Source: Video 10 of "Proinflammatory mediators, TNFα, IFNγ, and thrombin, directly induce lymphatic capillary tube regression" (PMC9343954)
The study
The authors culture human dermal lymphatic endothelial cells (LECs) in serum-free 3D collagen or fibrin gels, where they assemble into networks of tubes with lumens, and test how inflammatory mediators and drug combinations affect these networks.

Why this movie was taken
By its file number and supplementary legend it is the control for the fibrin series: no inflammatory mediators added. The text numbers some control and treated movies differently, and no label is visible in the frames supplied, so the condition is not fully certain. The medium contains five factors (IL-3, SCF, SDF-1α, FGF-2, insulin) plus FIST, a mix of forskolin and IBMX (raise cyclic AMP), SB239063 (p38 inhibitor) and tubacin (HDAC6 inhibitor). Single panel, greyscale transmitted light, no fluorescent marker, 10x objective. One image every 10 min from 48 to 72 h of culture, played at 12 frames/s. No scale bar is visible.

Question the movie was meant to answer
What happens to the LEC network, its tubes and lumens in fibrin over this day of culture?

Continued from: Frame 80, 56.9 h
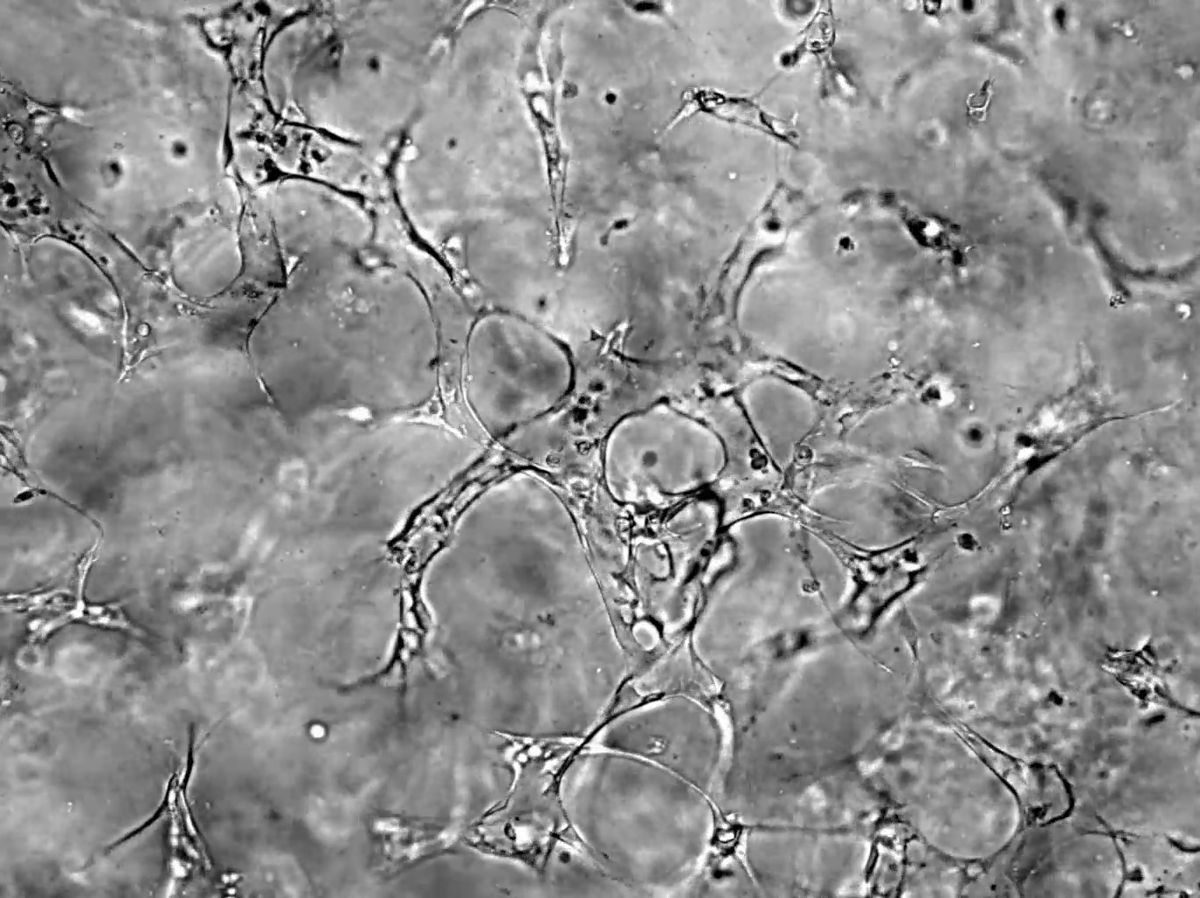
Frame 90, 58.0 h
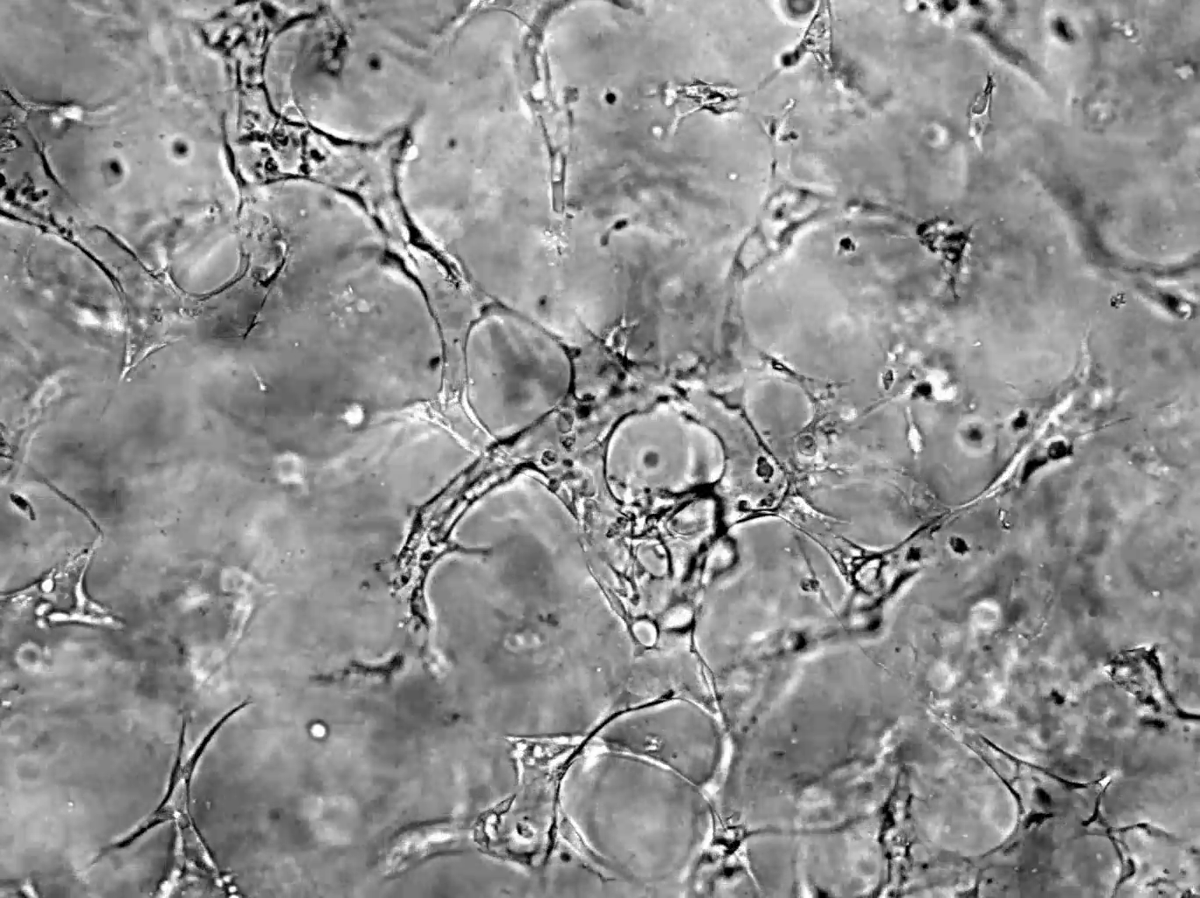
The network keeps its central frame and repairs part of the upper-left trunk while cutting weak links elsewhere. The trunk edge I described as broken again runs from the granular node toward the hub from about 57.4–57.6 h, and the descending limb darkens into a clearer second edge. That loss was therefore temporary, although this still does not prove an open lumen.

On the right, the triangular junction opens a pale space among its cells and draws its lower edge toward the neighbouring band. The strand below it, toward the lower-right trunk, fills out until about 57.2 h, then fades by 57.6 h, so the lower-right link is lost again. Below the hub, cells reduce a webbed, two-stranded bridge to mainly one strand, probably by retraction under tension.

The lower-left branch holds its foot until 57.8 h, then leaves it behind as a separate piece by 58.0 h, suggesting that tension tore a thin neck while the foot stayed anchored. The forked cell, still rooted in the cells at the bottom edge, meanwhile extends a new upward arm. The large hub spaces persist.

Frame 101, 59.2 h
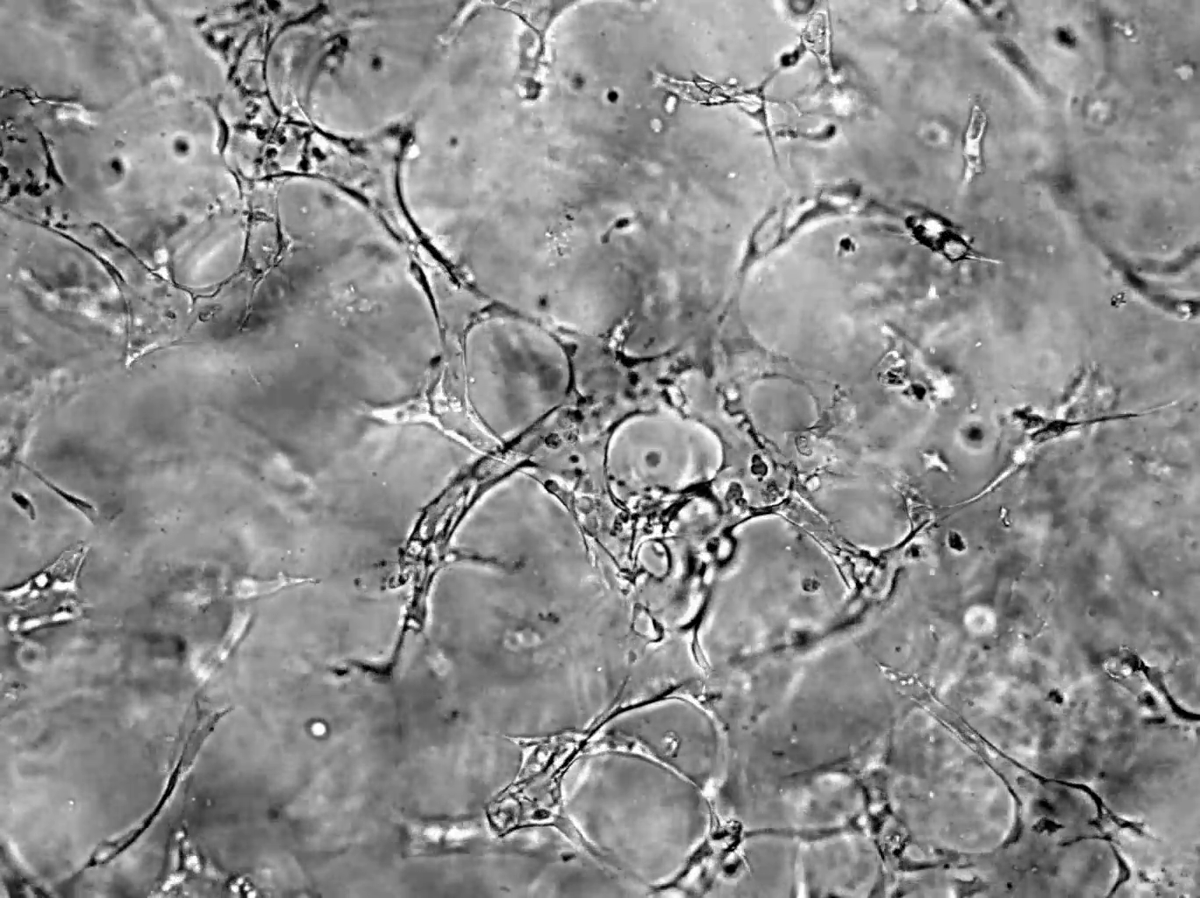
The network keeps its hub while nearby cells redirect their protrusions, rejoining one broken route and weakening others. At lower left, the branch regains a continuous link to its foot by about 58.5 h and holds it, so the separation I described as a tear was temporary, or a neck too thin to see.

At lower right, the trunk straightens and, mostly from 58.8 h, pushes its tip toward the band below the triangular junction without reaching it, probably by actin-driven protrusion guided along fibrin. The junction's pale space shrinks again, so it was not a stable lumen. The right-hand branch thins to a cord inward as its cell sends a long spike outward.

Elsewhere, the hanging sprout at the top withdraws more than half its length. The forked cell at lower left frees itself from the cells at the bottom edge by about 59.2 h and becomes a separate, bipolar cell lying across their stump, probably starting to migrate. Below the hub, smaller rounded spaces change shape and the strand to the bottom loop nearly parts, while the largest hub space persists.

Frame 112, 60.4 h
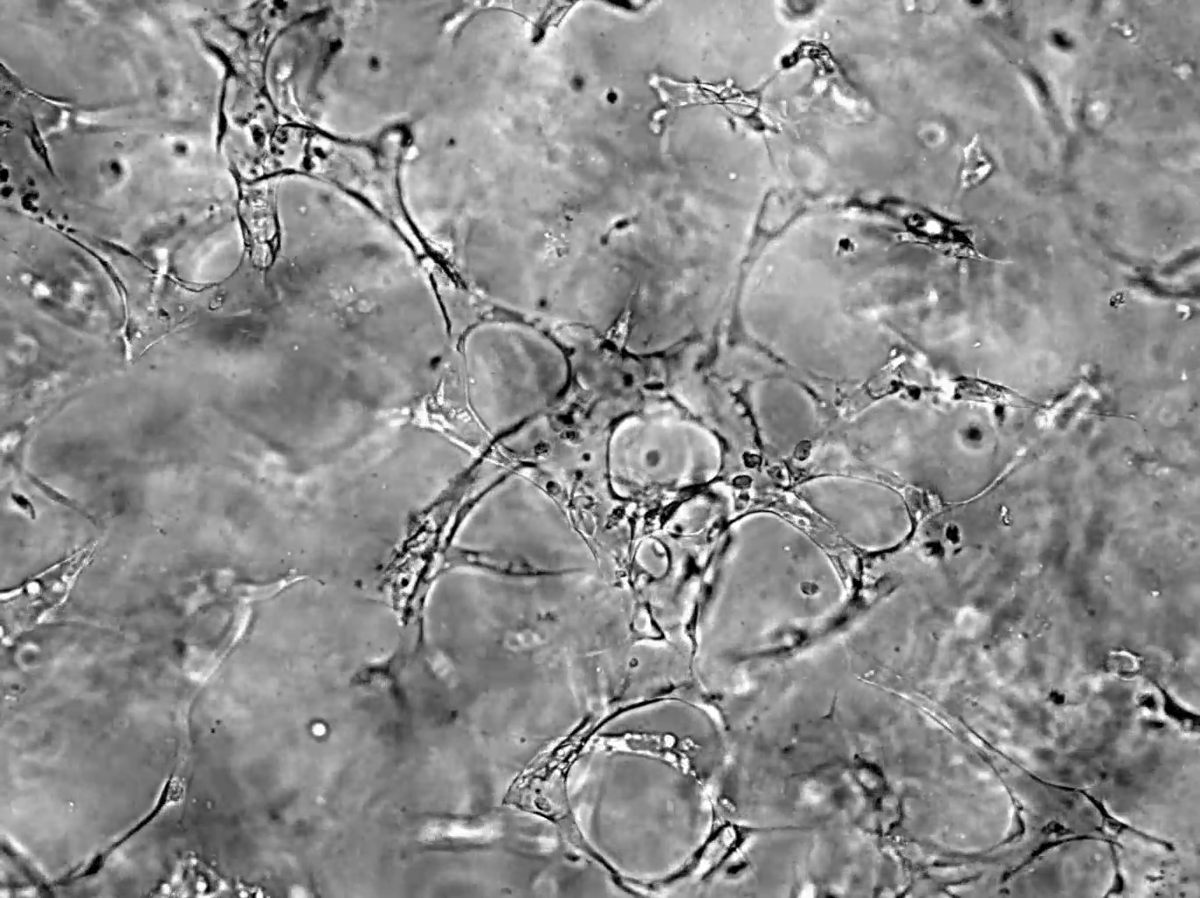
The network is closing loops around its hub, with cells shifting from free tips onto short connecting routes. Beside the triangular junction, cells draw an open, uneven space into a smooth oval with a nearly continuous rim, mostly complete by 59.9 h and still present at 60.4 h. Tension shared across cell-cell contacts could round it this way, but a ring of cells around fibrin would look the same as a lumen.

Above it, the upper right-hand arch strengthens its limb down to the hub from about 59.7 h. The spiked cell at the end of the right-hand branch apparently slides off that branch by about 59.7 h and stretches inward toward the stellate cell. Its straight spike trails behind, still clear at 60.0 h and faint by 60.4 h, as a migrating cell's tail would.

On the lower-left trunk, the side sprout extends toward the strand below the hub, reaching or nearly reaching it by 60.4 h, while the lower tip thins and fades, though some may be leaving focus. The bottom loop rounds up as its strand to the lower-right cells loses about half its contrast, though it can still be followed.

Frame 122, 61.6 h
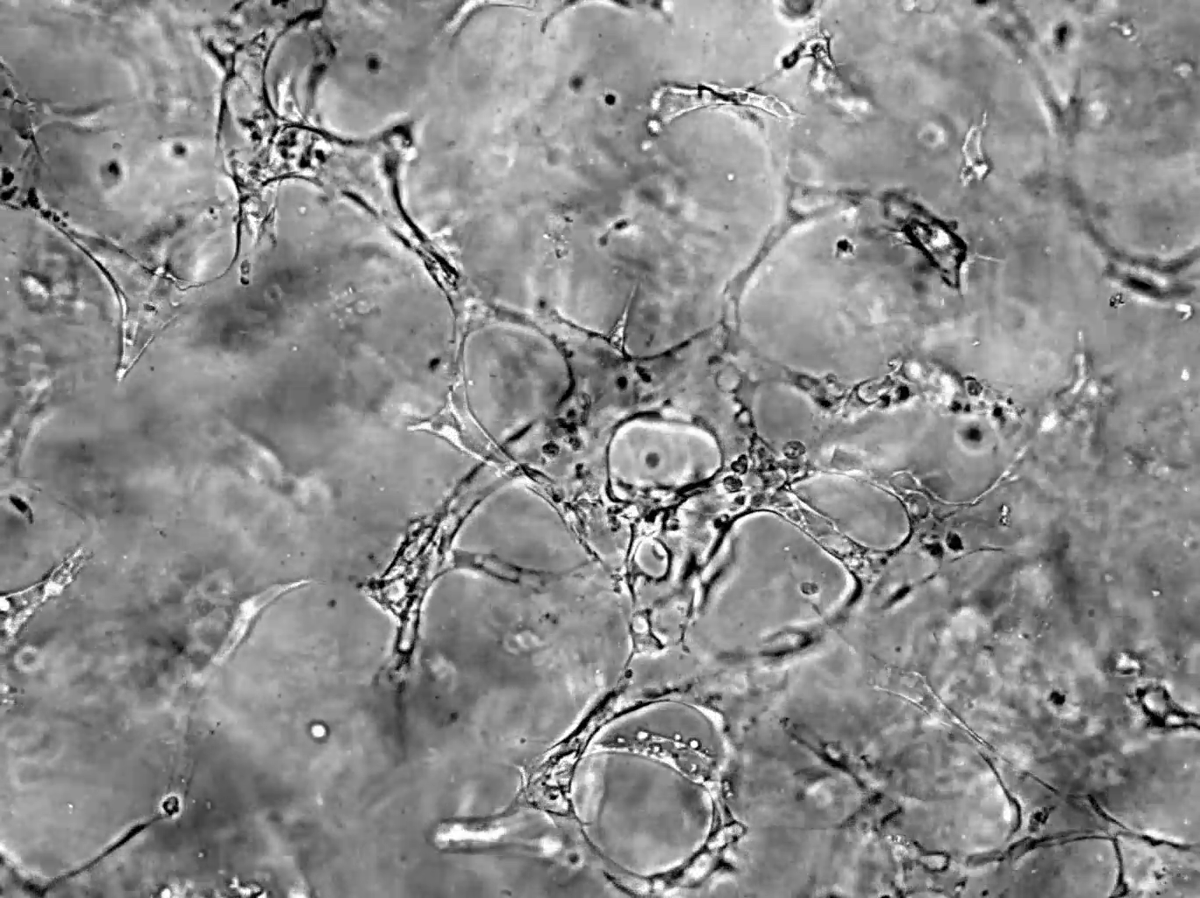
The network keeps its closed loops while the lymphatic endothelial cells around them pull in their long outer processes. The oval beside the triangular junction stays smooth and nearly complete, so it is outlasting the junction's earlier pale space, though still not proven to be a lumen. A fine process grows outward beside it from about 61.0 h and persists. The lower-right trunk sends a hair-thin thread to the neighbouring band from around 61.2–61.3 h. It is still traceable beyond the trunk's forked tip at 61.6 h: contact without a mature junction.

The upper right-hand cell compacts, and the span toward the stellate cell breaks into granular bodies, so that bridge was not lasting; retraction or cell damage could explain it. At lower left, the side sprout I saw nearly reaching its target shortens. The bipolar cell that left the bottom edge pulls its upper end into a small dark knob, while a pale, faint process still runs from it to the brighter cell above.

The top sprout gains a clearer thread to the arch below. The descending limb at the upper-left node narrows, again arguing against a stable tube there.

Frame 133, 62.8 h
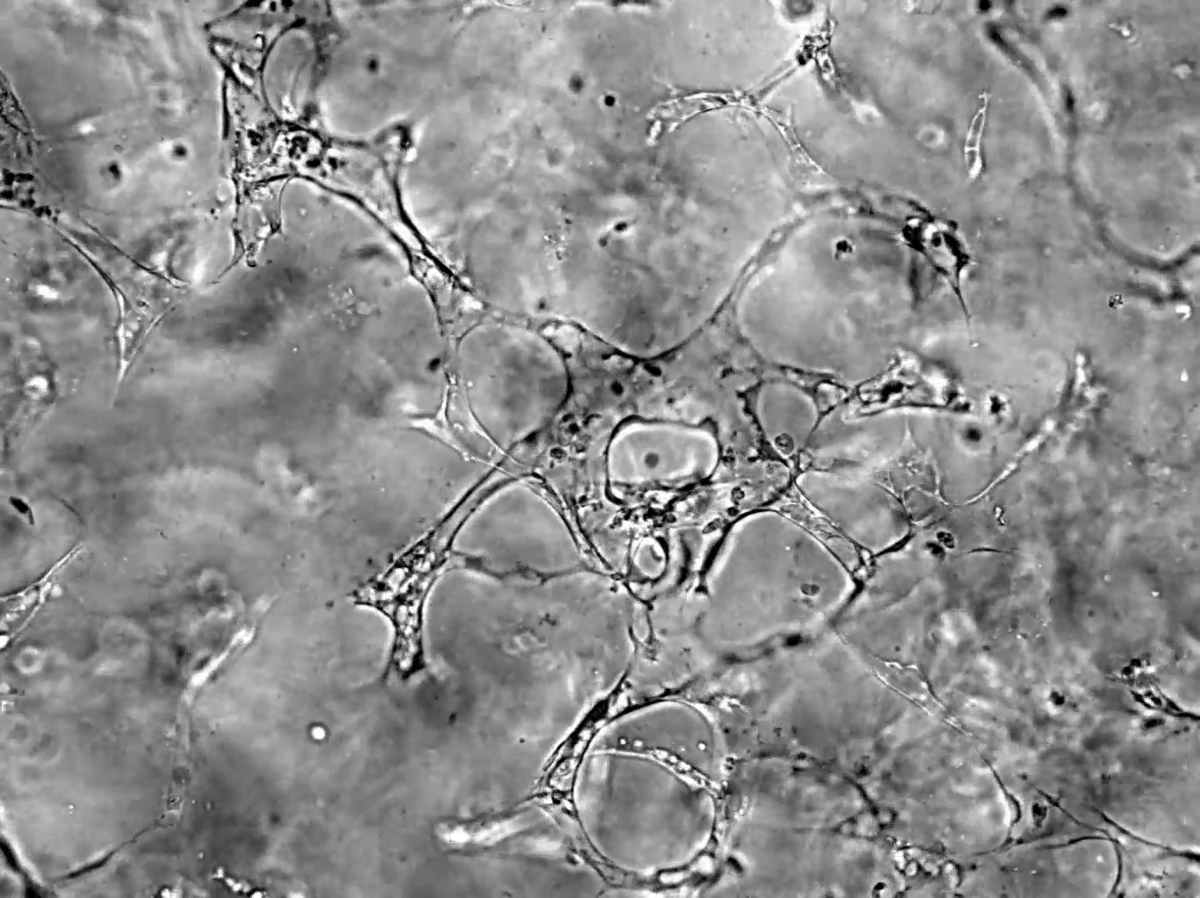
The network shifts back toward joining up: its lymphatic endothelial cells close several gaps while one loop opens. The lower-right trunk spreads its tip and sends a thread to the band below the triangular junction by 62.4–62.6 h. That band meets the top of the bottom loop from about 62.0 h. The lower-left side sprout reaches the strand below the hub by about 62.6 h, and the top sprout now links to its neighbour as well as the arch.

The oval beside the junction loses its upper rim by 62.8 h as a neighbouring cell fans out lacy processes, so it was probably a loop of cells rather than a sealed lumen. The granular bodies near the stellate cell regroup behind a smooth edge, which favours retraction over cell damage.

The hub withdraws its spike by about 62.1 h, and its upper margin smooths into a continuous arc with the right-hand arch, probably under shared tension. The largest hub space persists.

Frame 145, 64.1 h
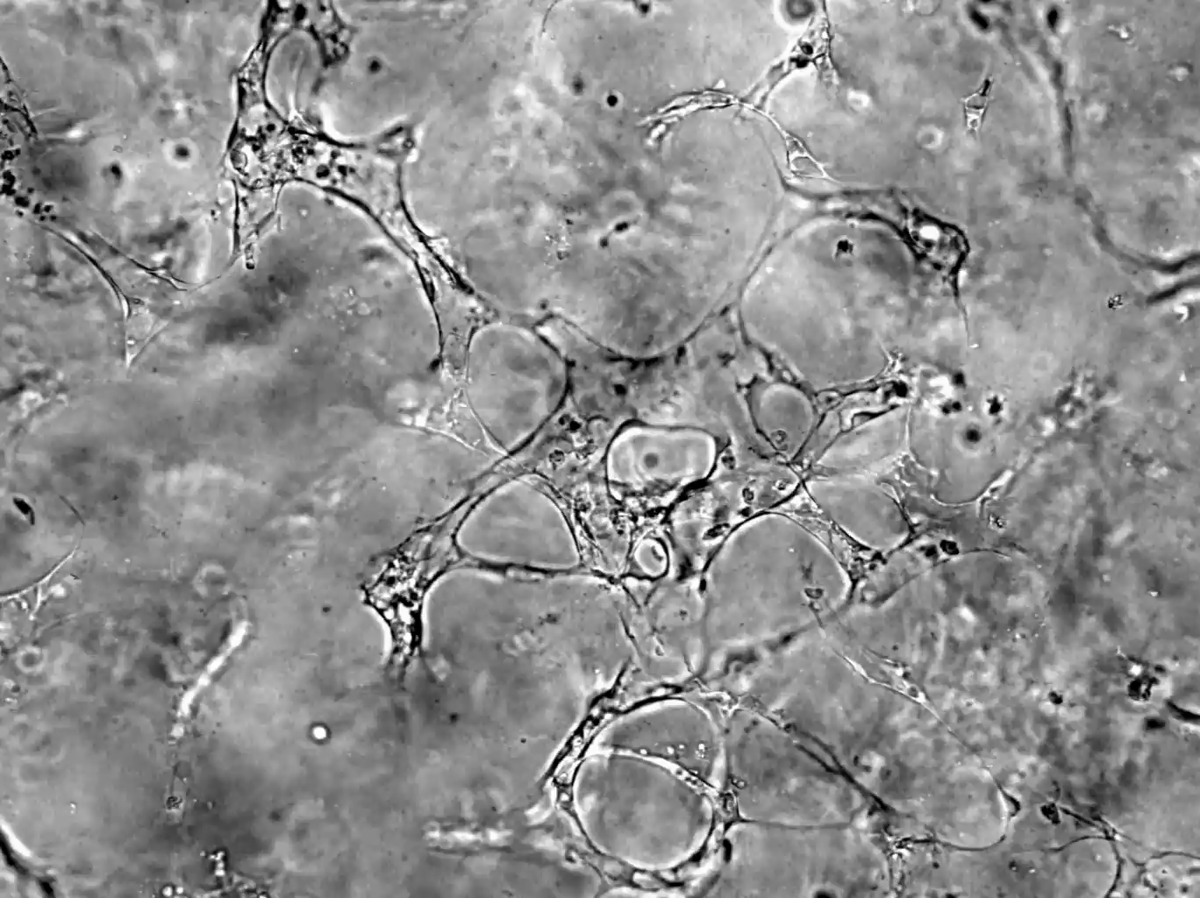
The network turns some tentative contacts into load-bearing links and thins others. The lower-left side sprout that had only just reached the strand below the hub now holds as a thicker, straighter cord, closing a smooth-rimmed space. That contact has probably matured, with cells moving along it, although the space may simply be fibrin framed by cells.

At the bottom loop, cells build a branch to the lower-right group, distinct by 63.9–64.1 h. The fine straight strand below it sharpens again after several faint hours, so that older link had weakened rather than gone. By contrast, the cells joining the hub to this loop thin to faint strands.

At the top, the sprout spreads a triangular foot onto the right-hand arch while the arch's limb to the hub becomes hair-thin, suggesting redistribution of cytoplasm and tension. At lower left, the brighter cell pulls clear of the process joining it to its partner by 63.3 h, leaving granular remnants, and the partner moves out of view by about 63.7 h. This fits a cell migrating away until its tail detaches. The largest hub space persists but becomes notched along its upper rim.

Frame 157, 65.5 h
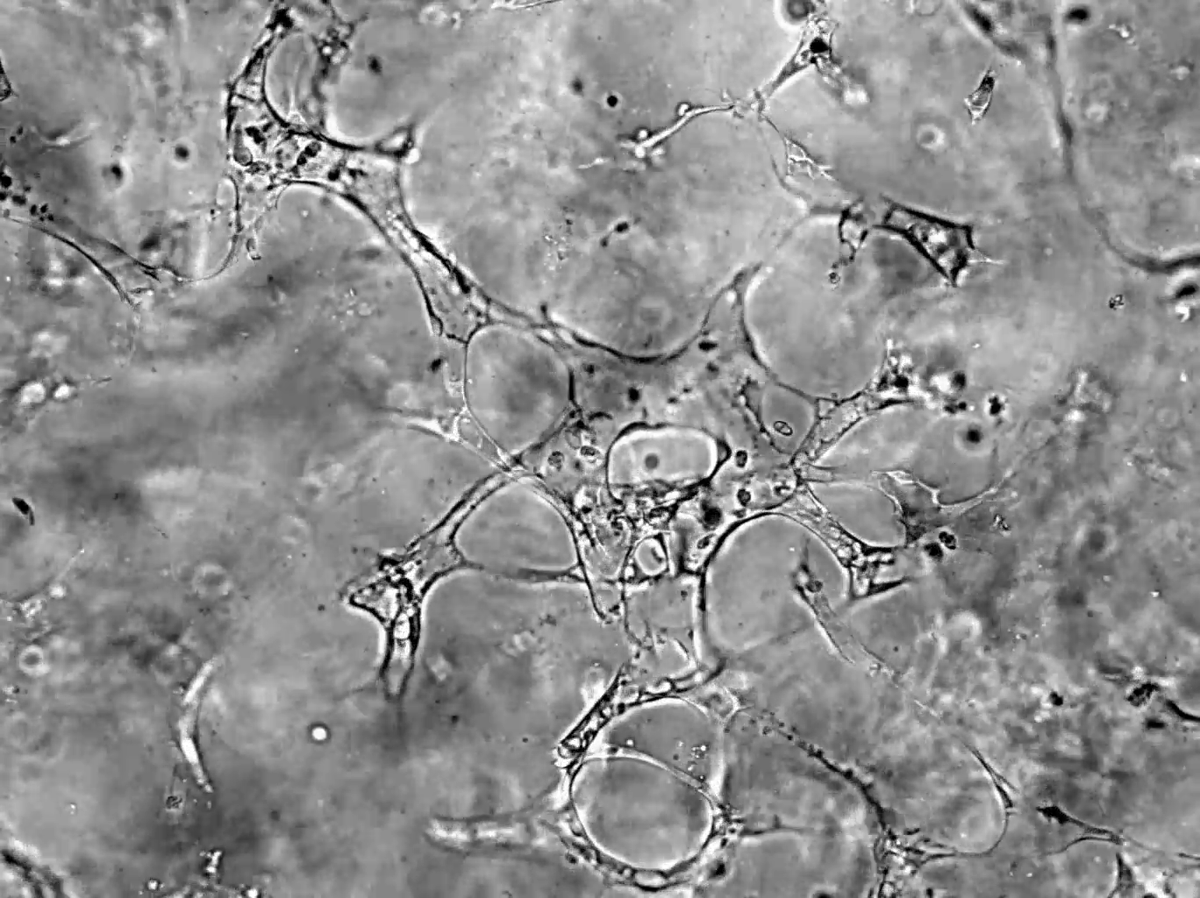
The network swaps one route to its bottom loop for another. The granular band from the triangular junction to that loop thins sharply between 64.4 and 64.8 h and is barely traceable by 65.5 h, leaving a short stub at the junction. Over the same period, cells build a firm strand straight down from the hub, clear by about 65.0 h, closing a smooth arch. Cytoplasm probably drained from the old link while cells or tension shifted to the new one, so the hub-to-loop thinning I noted was temporary. Meanwhile the lower-right trunk's leading cell advances past the thinning band toward the junction, its broad front moving up as the part behind it narrows, so it is probably migrating rather than only probing.

Outer contacts fare worse. The right-hand arch cell compacts into an angular body and its limb to the hub largely disappears by 65.5 h, leaving the hub a tapered spike. The top sprout's fanned arm collapses into a beaded thread by 64.8 h, consistent with retraction. The loop's new branch to the lower-right group also becomes beaded and its straight strand shortens, so I called those links load-bearing too soon. The largest hub space persists.

